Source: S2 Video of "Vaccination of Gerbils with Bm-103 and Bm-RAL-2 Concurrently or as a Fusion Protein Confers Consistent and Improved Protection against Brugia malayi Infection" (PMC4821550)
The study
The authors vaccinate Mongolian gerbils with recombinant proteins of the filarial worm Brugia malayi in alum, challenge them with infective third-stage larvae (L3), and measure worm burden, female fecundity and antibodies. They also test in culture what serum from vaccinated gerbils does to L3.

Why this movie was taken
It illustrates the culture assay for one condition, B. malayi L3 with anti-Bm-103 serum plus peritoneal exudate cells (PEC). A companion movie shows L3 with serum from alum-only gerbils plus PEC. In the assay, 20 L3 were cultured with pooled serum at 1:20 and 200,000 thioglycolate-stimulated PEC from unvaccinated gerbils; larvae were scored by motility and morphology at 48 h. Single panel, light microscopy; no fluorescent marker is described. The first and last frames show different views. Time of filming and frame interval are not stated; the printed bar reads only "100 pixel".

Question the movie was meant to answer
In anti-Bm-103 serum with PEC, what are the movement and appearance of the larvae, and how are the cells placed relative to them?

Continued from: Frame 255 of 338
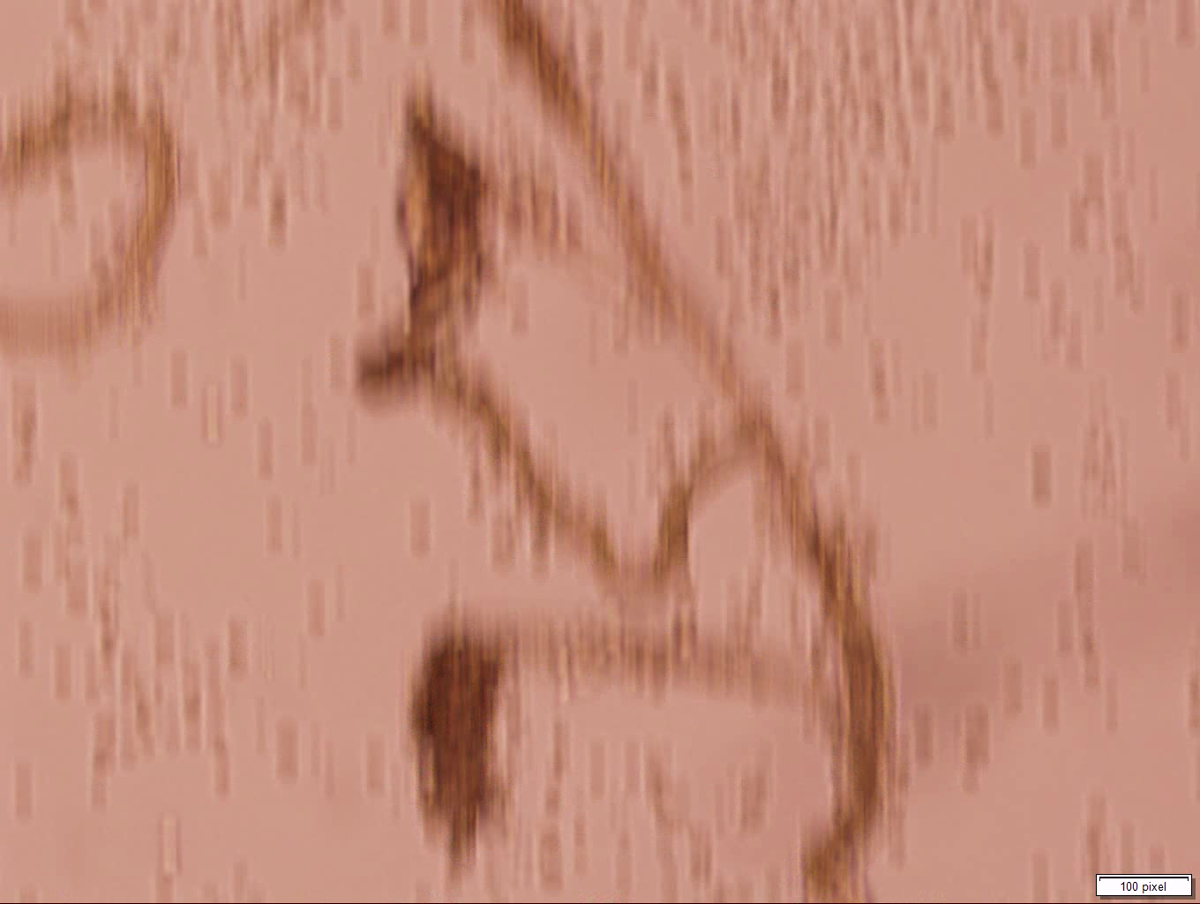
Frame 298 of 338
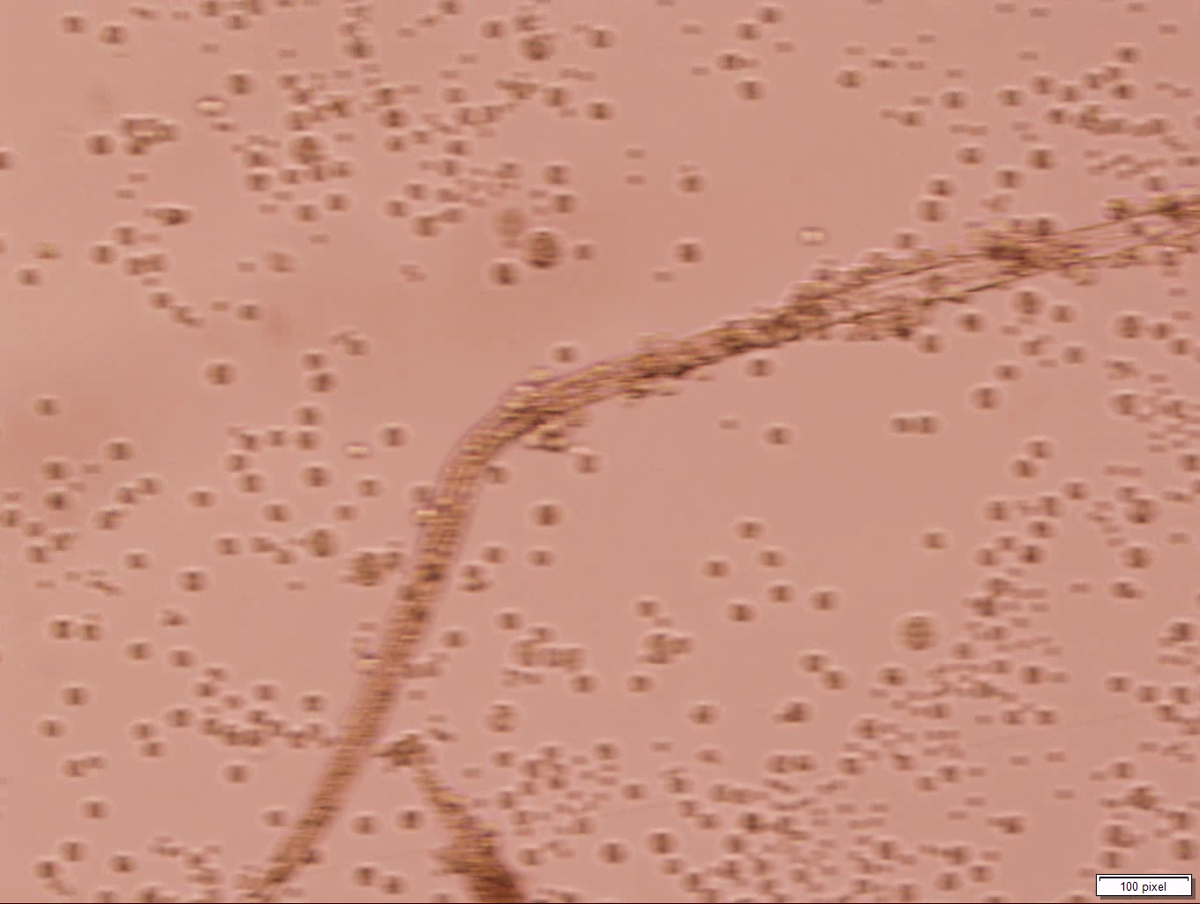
Another larva shows that immobility and patchy PEC attachment extend beyond the tangle. Its tapered end stays at the same distance from the neighbouring coated tip, and its gentle bend keeps its shape while the view travels along it, so it makes no visible movement of its own. It is not kinked or pleated: the outline near the bend is smooth and rounded, suggesting that some turgor or cuticle stiffness remains, although its contents are coarsely granular. Farther along, sparser contents between two fine edges could mean tissue loss or separation from the cuticle, but overlap is possible.

Round PEC cluster at the bend and along the farther stretch, yet are few toward the tapered end, again suggesting local differences in exposed antigen or surface damage. Renewed sharpness also shows PEC still on the tangled bodies, confirming that blur had only hidden them. The thrashing larva is not recognisable here; continuity with this one is unproven.

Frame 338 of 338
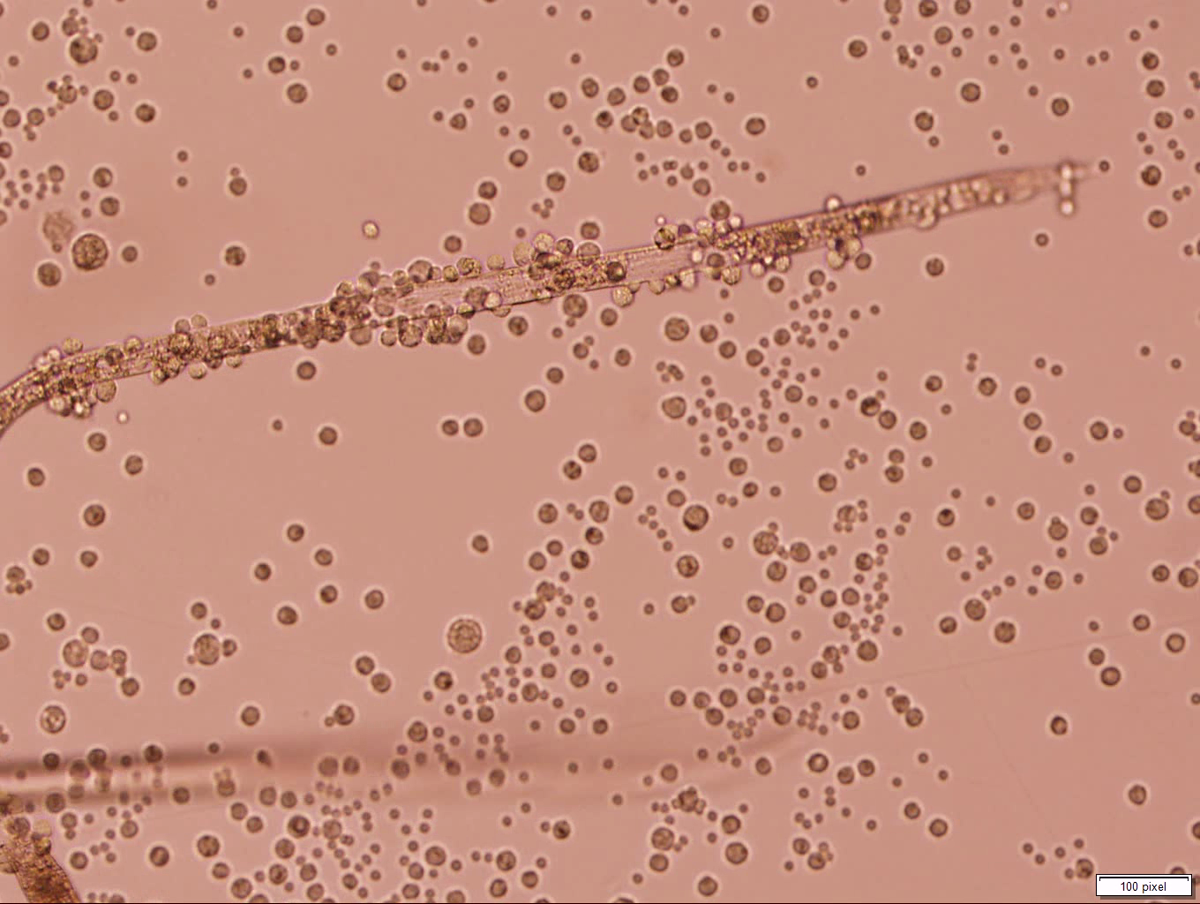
This cell-bearing larva is shoved abruptly, most likely by a motile neighbour. Its far end, tipped with a few cells, comes into view, so both of its ends have now been seen. It lies still until the fold of a smooth body appears against its bend. At that moment the bend blurs first and the far end follows: the bend side rises, the far tip drops by about a body width, and the middle hardly moves, like a stiff rod pivoting. The larva then rests in the new pose while the smooth body swings its own free, tapered end across the floor cells. That is a third end, so the smooth body is another larva, perhaps the thrasher seen earlier. A passive push explains the jerk best; a small muscular contribution is not excluded.

The round PEC ride with the body through the jerk without obvious loss, the clearest evidence here of firm adhesion. Sharper focus also shows granular contents interrupted by clear stretches between intact edges, consistent with tissue retracting inside the cuticle. The cuticle tube thus still transmits a push along its length although its contents look damaged.

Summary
Filarial L3 are pressurised tubes that move when longitudinal muscle works against turgor and an elastic cuticle. Host cells cannot engulf them, so PEC must act from outside, probably through antibody and Fc receptors; the movie does not test that link. Frame interval is unknown, so times are frame numbers.

From frame 1 the larvae were in contrasting states. One smooth larva thrashed until it left view near frame 220, coiling, extending and folding without lasting kinks, and stayed largely free of clearly attached cells. The pleated, kinked and long coated larvae carried PEC and showed no coordinated bending. The smooth larva pushed the tangled pair (frames 36–137), which was displaced again out of view (by frame 210); all three then stayed still relative to the floor cells (frames 222–264). A knotted larva with patchy PEC kept its shape while being shoved about one and a half body widths (frames 166–204). Another PEC-bearing larva pivoted when a smooth, motile body met its bend (frame 330), most likely a passive push. No PEC visibly attached or detached, and no larva visibly changed from moving to still.

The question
The movie answers this partly. Several larvae showed no clear movement of their own, with granular contents and sometimes tight coiling, kinks or clear internal gaps, while round PEC clustered on their surfaces (frames 1, 65, 252, 338). At least one larva stayed vigorous and smooth, with few if any cells clearly attached (frames 1–220). Adhesion was uneven between and along larvae, and many PEC stayed free on the floor. In the companion alum-serum movie, larvae followed over successive frames coil and thrash with smooth outlines and no dense coat, though some dots on them could be attached cells. That contrast fits a serum effect, but it compares one movie with one movie. The movies show association, not cause: attachment and damage preceded filming, fields were selected, and death and 48 h scores need the full counts.

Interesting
1. PEC crowd the long coated larva's middle but spare its wavy end (frames 65, 107). The native Bm-103 protein lies in the L3 hypodermis, beneath the cuticle [PMC6762197], so patches could mark where antigen escapes or the surface is damaged. The pattern is clear; its cause is a guess. Stain bound IgG and Bm-103 on live larvae, with a damage dye, and map PEC against both.

2. The thrashing larva stays nearly bare where PEC are plentiful (frames 47–209). Movement may shear cells off, it may expose less antigen, or PEC may prefer failing larvae. In serum-free culture, heat-killing raised the share of B. malayi L3 carrying any gerbil PEC only from 5.6% to 16.7% [PMC7788973], so death alone may not give a dense coat. I am fairly sure of the bareness, not its cause. Compare live, reversibly paralysed and heat-killed L3 in immune and control serum, filming from time zero.

3. The last larva has clear stretches between intact edges among granular contents (frame 338), while another is wound into what looks like a tight corkscrew (frames 65, 252). Tissue may retract inside a persisting cuticle, and spastic contraction may be a separate form of failure. I am moderately sure of the appearances; overlap or a moult-related gap could mimic retraction. Electron microscopy with viability staining would test this.

